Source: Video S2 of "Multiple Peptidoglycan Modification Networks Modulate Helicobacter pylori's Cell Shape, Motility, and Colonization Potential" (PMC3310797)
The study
The authors study genes that affect the helical cell shape of the stomach bacterium Helicobacter pylori, including csd4, found in a screen for altered cell shape. They compare mutants with wild-type for shape, cell wall composition, motility and mouse stomach colonization.

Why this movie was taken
It is part of the tests of swimming in viscous polymer solutions. Live wild-type (helical) and csd4 mutant bacteria were filmed in 0.5% methylcellulose; by the methods, concentrated broth culture was added to pre-warmed Brucella broth with serum and the polymer, then put on a depression slide. Greyscale imaging at 600× (60× objective), with no fluorescent marker mentioned. The caption puts the mutant on the left and wild-type on the right, but no dividing line or strain label is visible in the two frames checked, so the layout is unsure. One frame every 0.1 s, 50 frames, about 5 s; a clock at lower right in the last frame reads 5.258 s. No scale bar visible.

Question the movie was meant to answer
How do wild-type and csd4 mutant cells move in a viscous polymer solution?

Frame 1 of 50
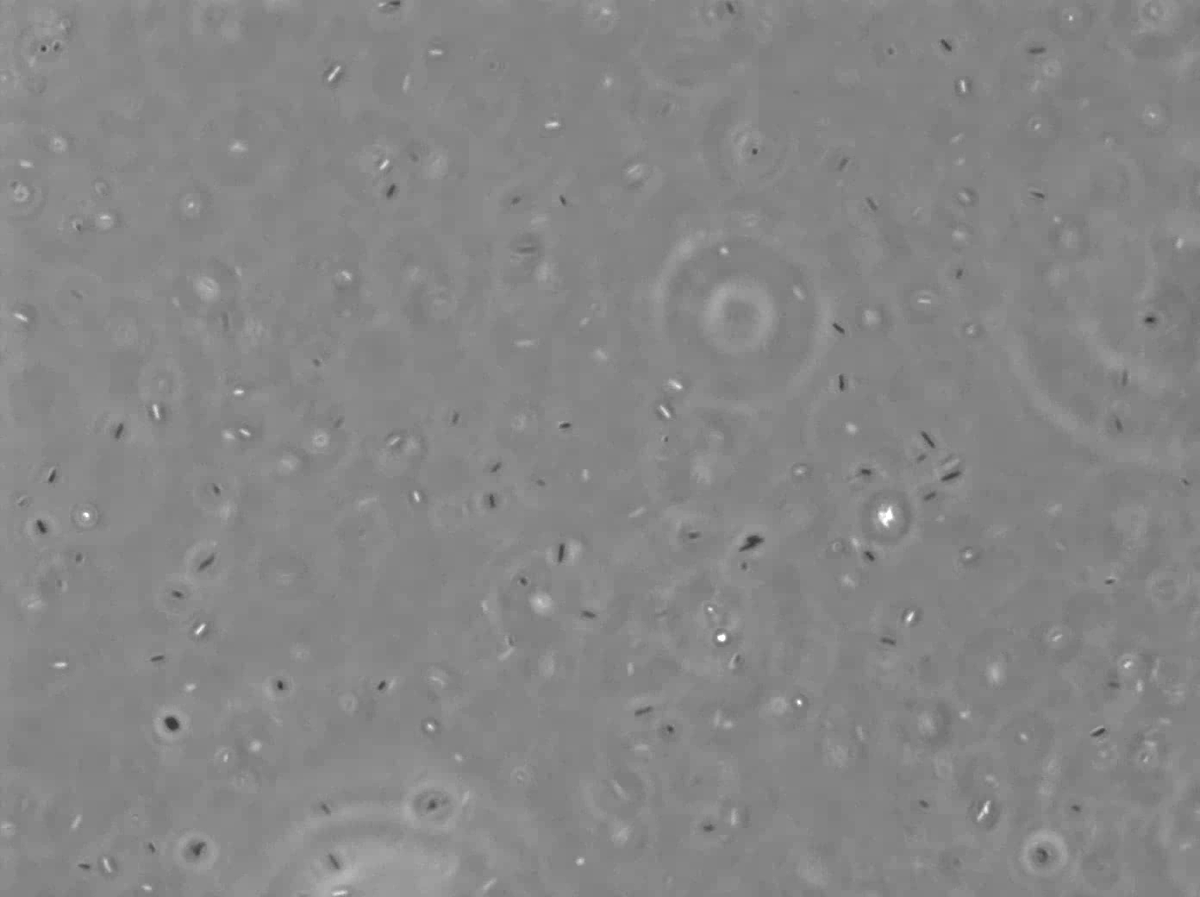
Helicobacter pylori cells hang in a methylcellulose solution, a stand-in for the thick fluid and mucus this bacterium crosses to reach the stomach lining. Each cell is normally a short helical rod, its form held by a peptidoglycan wall, and it is driven by a bundle of sheathed flagella at one pole. Ion-driven motors spin the flagella while the body counter-rotates. A helical body could add some thrust as it turns, the corkscrew idea, though in other work flagella supply most of the propulsion. Csd4 is known as a wall-trimming peptidase whose loss gives straight rods, so the comparison asks whether body shape matters for swimming when the motors are presumably intact.

At this moment the population is dispersed through the depth of the fluid: some rods are sharp and dark, while others appear bright or ringed because they lie out of focus. Most are single, short rods pointing in all directions, so the cells share no common heading or visible flow alignment; a few denser bodies are probably clumps. Neither helical turns nor flagella are resolved, and no boundary separates the strains, so I cannot assign genotype by shape. Which cells are swimming will only show in their displacement over the next tenths of a second.

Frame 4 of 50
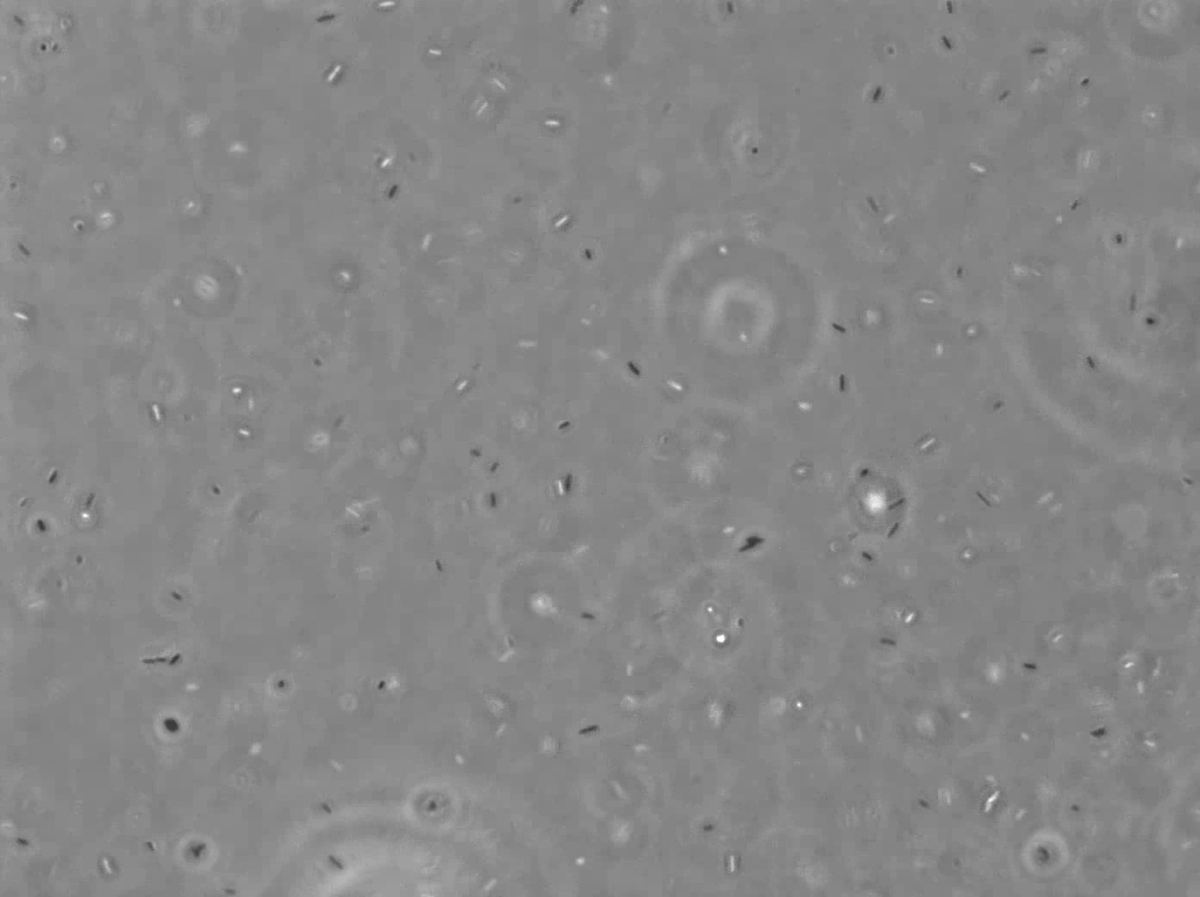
The fluid holds two populations: cells swimming under flagellar power and cells holding still. Several rods travel steadily along their own long axes. One below the central clump slides about three body lengths in 0.3 s, nearly equal distances each step, while another runs almost perpendicular to it and a third heads diagonally away from the bright clump. Their neighbours, including the dark central clump, stay in place, so this is propulsion rather than flow or drift. At roughly ten body lengths per second, these motors work well against the polymer. At this scale there is no coasting, so even spacing implies continuous thrust.

Some rods blur or sharpen as they move, probably swimming through the focal plane. The stationary cells may lack working flagella, be stuck to the glass or be dead. The bright clump shifts slightly, perhaps tugged by attached cells.

Movers and non-movers occur on both sides of the field, so neither strain looks immotile if the caption layout holds; a speed difference cannot be judged yet.

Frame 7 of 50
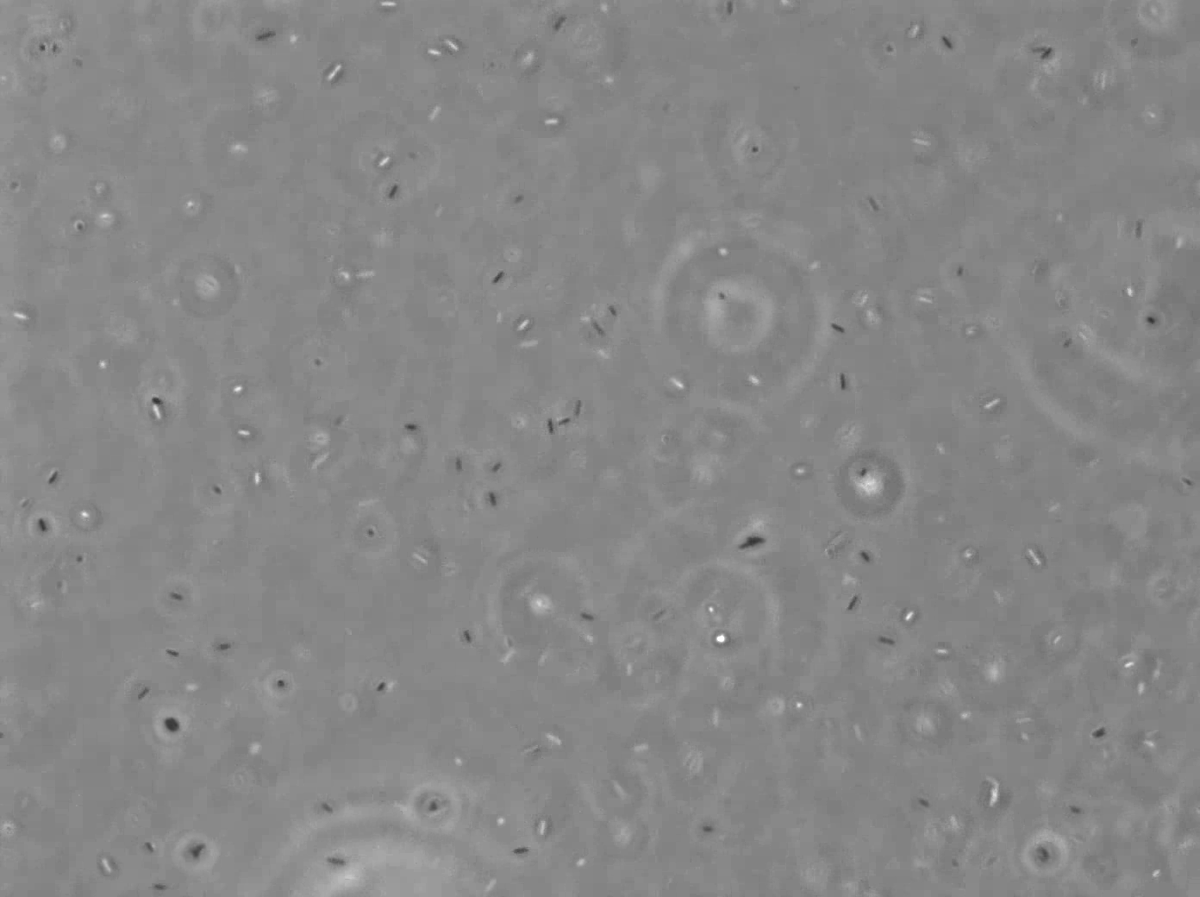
The swimmers hold straight runs through the polymer, so their flagellar bundles are driving without a visible reversal or turn in the cells I can follow. A rod below the bright clump advances about one and a half body lengths every 0.1 s on an almost straight line, while others make shorter but equally regular steps. The earlier estimate of ten body lengths per second is therefore nearer ten to fifteen across these cells. H. pylori is known to reverse, but 0.3 s may be too short to catch it.

In the left half, two rods separate from around a stationary cell, one along and one obliquely away, with no obvious deflection; they probably passed at different depths. The bright clump moves unevenly and defocuses while a dark body beside it stays put, which fits pulling by attached swimmers better than flow.

Step lengths overlap between the two sides, so this handful of tracks gives no strain difference.

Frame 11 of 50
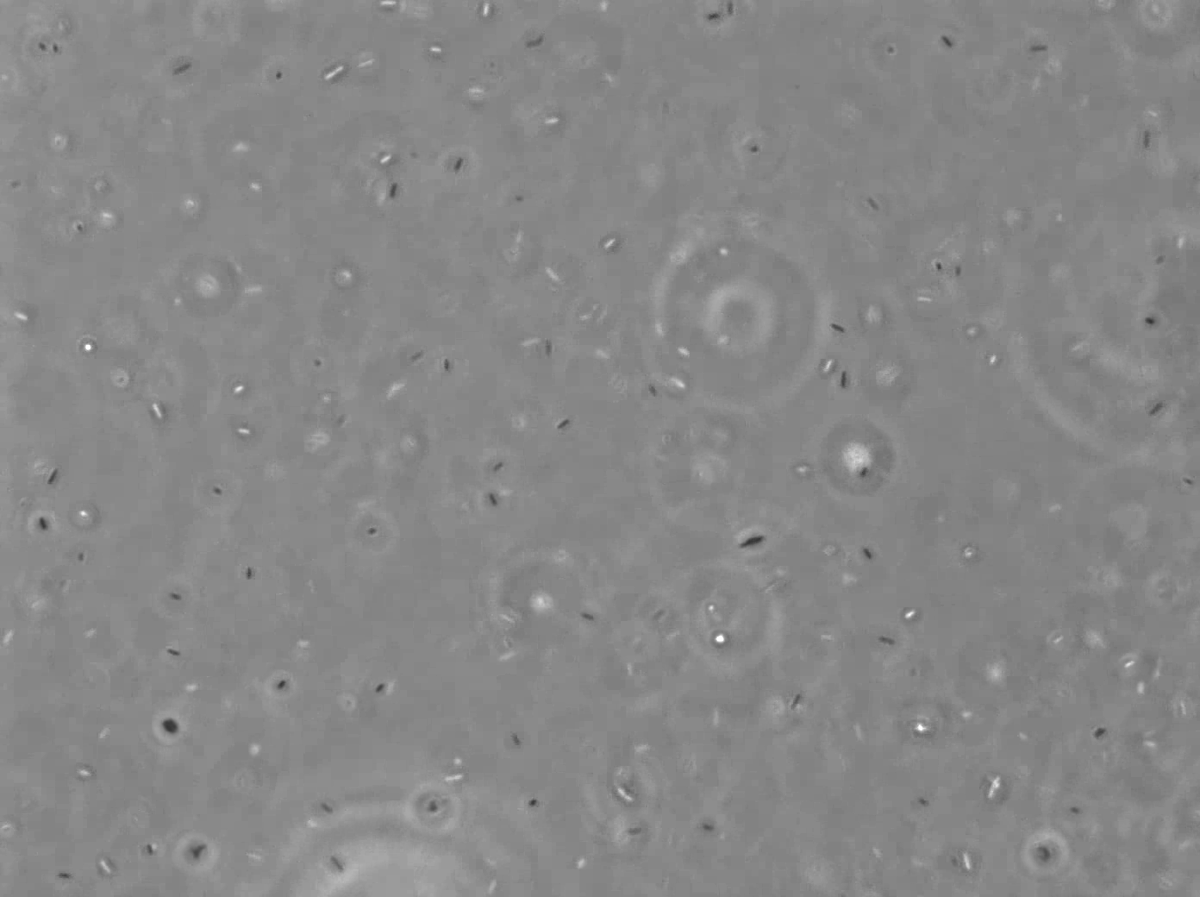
The flagellar bundles keep the swimmers in straight, steady runs, and no reversal appears in the tracks I can follow over 0.4 s. One rod covers about six body lengths in four nearly equal steps. Others manage about one length per step, and fast and slow cells swim close together. A single view cannot separate speed differences from tilt: one swimmer that looks nearly end-on shifts from dark to bright to blurred, so it is crossing the focal plane, and its sideways displacement understates its true speed.

The bright clump now creeps steadily at roughly a third of that pace, sliding past a rod that stays fixed. Probably a few attached cells outpull their neighbours against its larger drag; local flow should have carried nearby rods too.

The fastest rod crosses the midline without a break, suggesting one continuous field. My earlier left–right comparisons therefore should not be read as mutant versus wild-type.

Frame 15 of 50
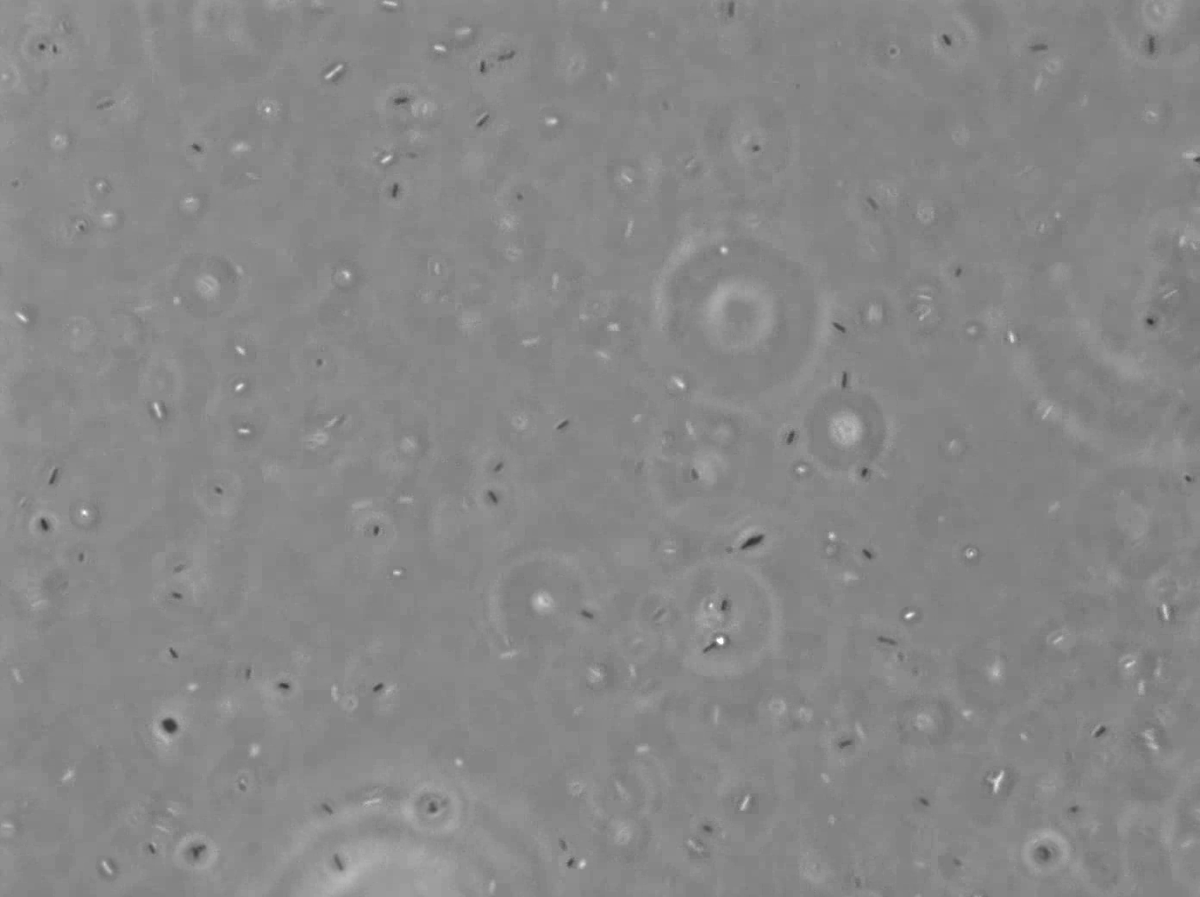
The motors keep each swimmer at its own nearly constant speed, and swimmers close together differ about twofold. Near the large out-of-focus body, one rod covers about one and a half body lengths per 0.1 s and fades as it leaves focus, while another that stays dark and sharp covers just under one per 0.1 s. That slower cell probably swims nearly level, so tilt alone is unlikely to explain its pace. It may differ in flagella, motor torque, body size or shape, or distance from the glass, none of which can be separated here. I can follow no reversal across these 0.4 s.

Another rod runs past a stationary neighbour beside the bright clump, changing from bright to ringed to dark as it crosses the focal plane. It keeps its heading, so the polymer appears to let the cells move freely in depth too.

The bright clump has now pulled clear of the stationary dark rod and blurs as it goes, which supports towing by attached cells, also partly in depth.

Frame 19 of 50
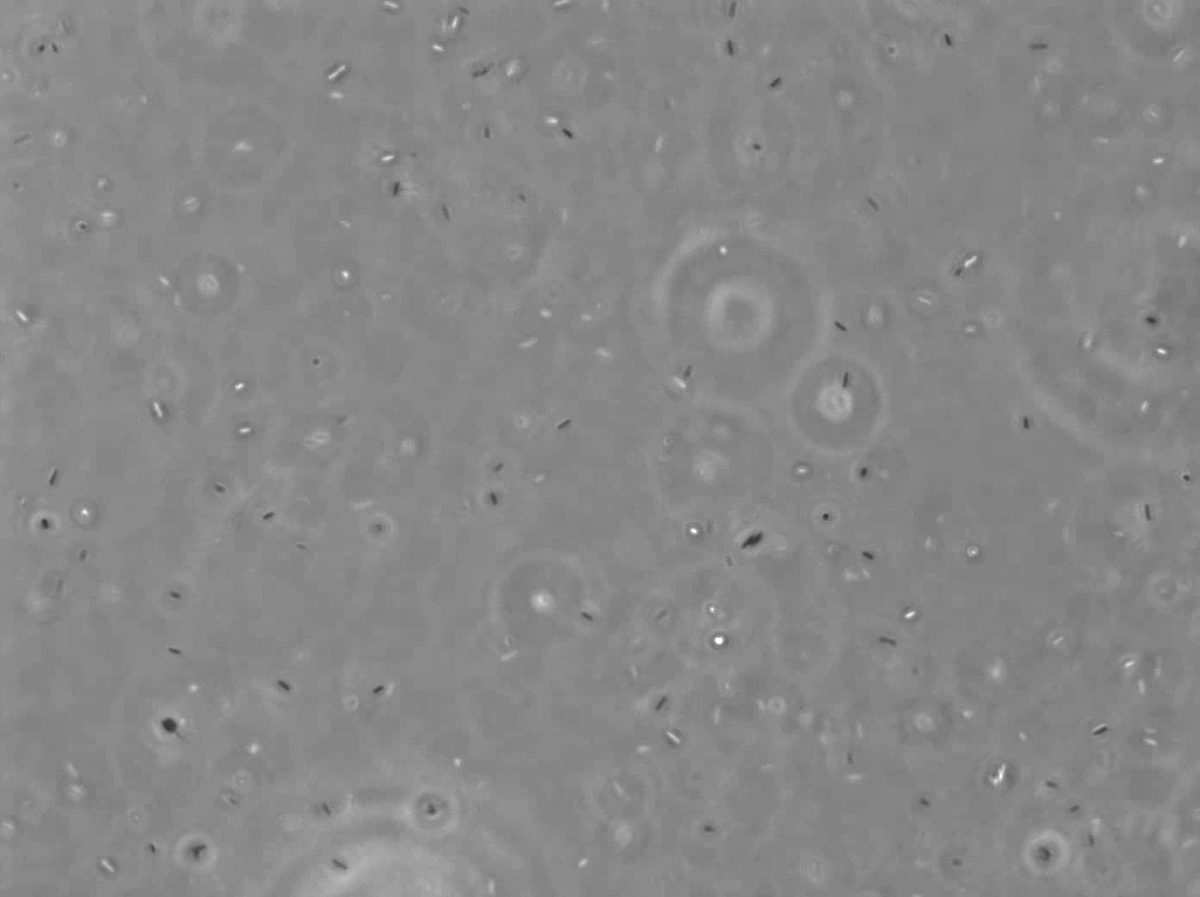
The motors keep delivering steady thrust. A swimmer passes close beside a stationary rod near the large ringed body, taking equal steps of nearly one and a half body lengths per 0.1 s, and neither the swimmer's path nor the neighbour's position changes. Left of that body, two blurred cells run almost parallel, yet one covers about a third more distance per step, so pace again appears to be a property of each cell. A rod that overlapped the small bright spot in the lower centre has swum clear and left the spot behind, so it was passing rather than attached. I still see no reversal.

The towed bright clump creeps on at about four body lengths per second, its halo widening as it leaves focus and overlaps another fixed rod. My earlier argument against flow was too strong, since fixed rods may be stuck to glass. Other blurred bodies also stay put, however, so attached swimmers remain the likelier cause, though none is resolved.

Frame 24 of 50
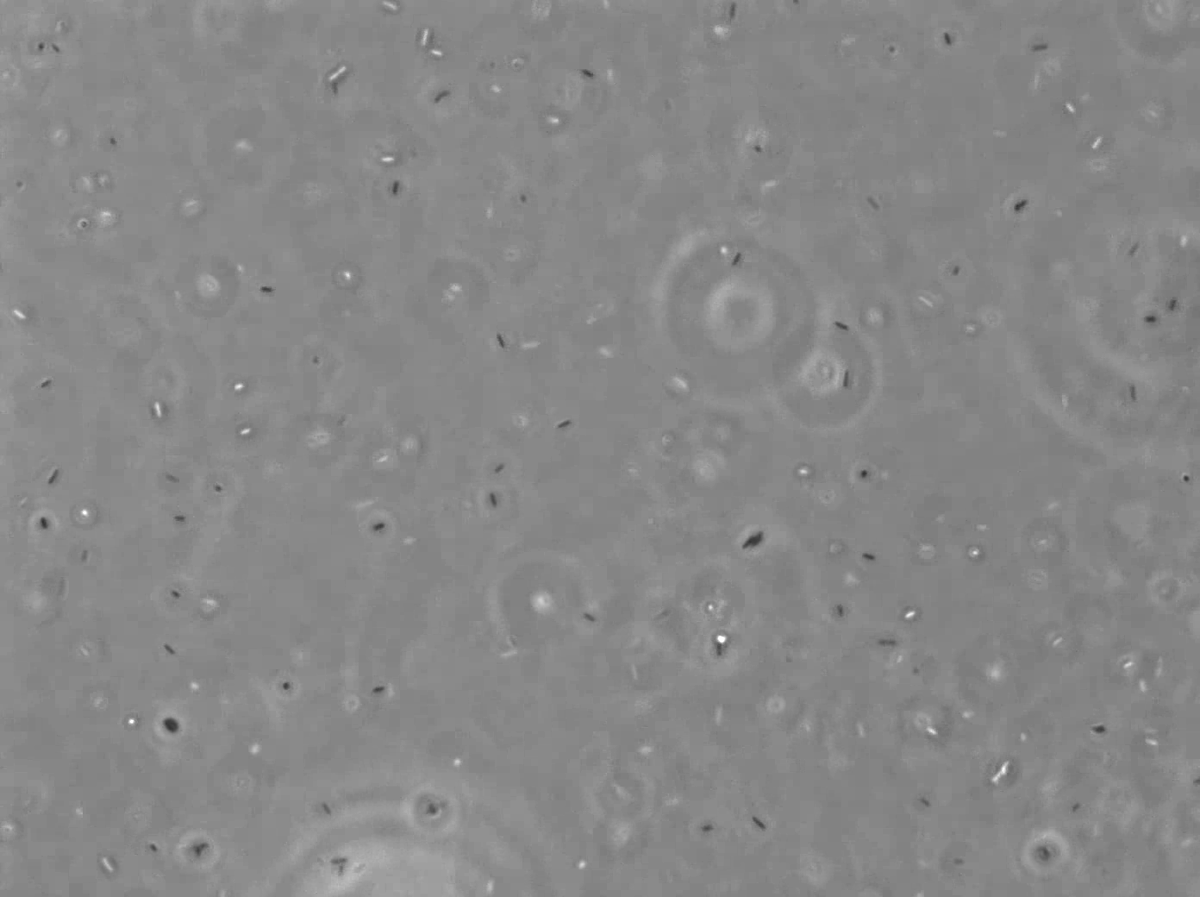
The flagella hold thrust and heading steady for a full half second, even when paths cross. One rod runs straight in front of the large ringed body, covering nearly one and a half body lengths every 0.1 s. It stays sharp, so it is swimming almost level and tilt hides little of its speed. To its left, a second rod keeps a similar pace. A blurred, slower swimmer cuts across the second rod's track and neither turns, so they probably pass at different depths. In other bacteria, swimming close to glass bends paths into arcs; these straight runs hint that the cells are clear of it, though the tracks are short. I still see no reversal.

Near the dark central clump, a small cell turns from dark to bright to ringed while shifting only about one body length. It is probably swimming nearly end-on through focus, so some apparently slow cells may be strong swimmers.

The bright clump keeps creeping past its fixed neighbour, consistent with towing.

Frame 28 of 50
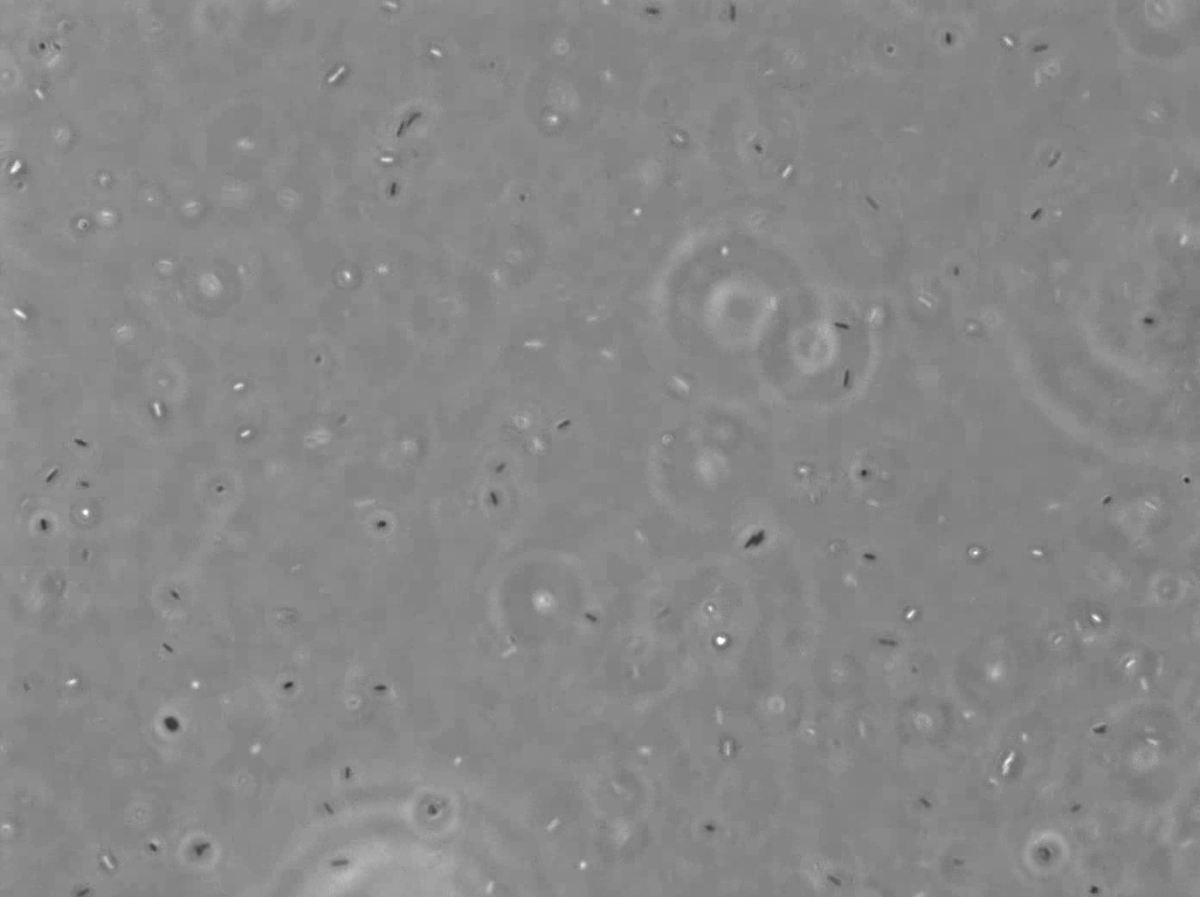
The flagellar motors keep each cell at its own pace, now seen in four neighbouring swimmers to the right of the dark central clump. One rod skims past a stationary ringed cell, and a second runs almost perpendicular to it beside another fixed rod. Both take nearly equal steps of roughly one and a half to two body lengths per 0.1 s. Two others, farther right, advance only about two thirds as far per step, just as regularly. Intermittent snagging in the polymer would make steps uneven, so these cells more likely differ in steady thrust, drag or tilt. Tilt matters here: one slower cell passes from ringed to bright to dark while holding its heading, so some of its motion is through depth.

The fixed neighbours do not shift as swimmers pass, consistent with attachment to glass or weak coupling through the fluid. I can follow no reversal in these tracks, and the bright clump continues its slow creep. Without strain labels, the differences in pace cannot be assigned to cell shape.

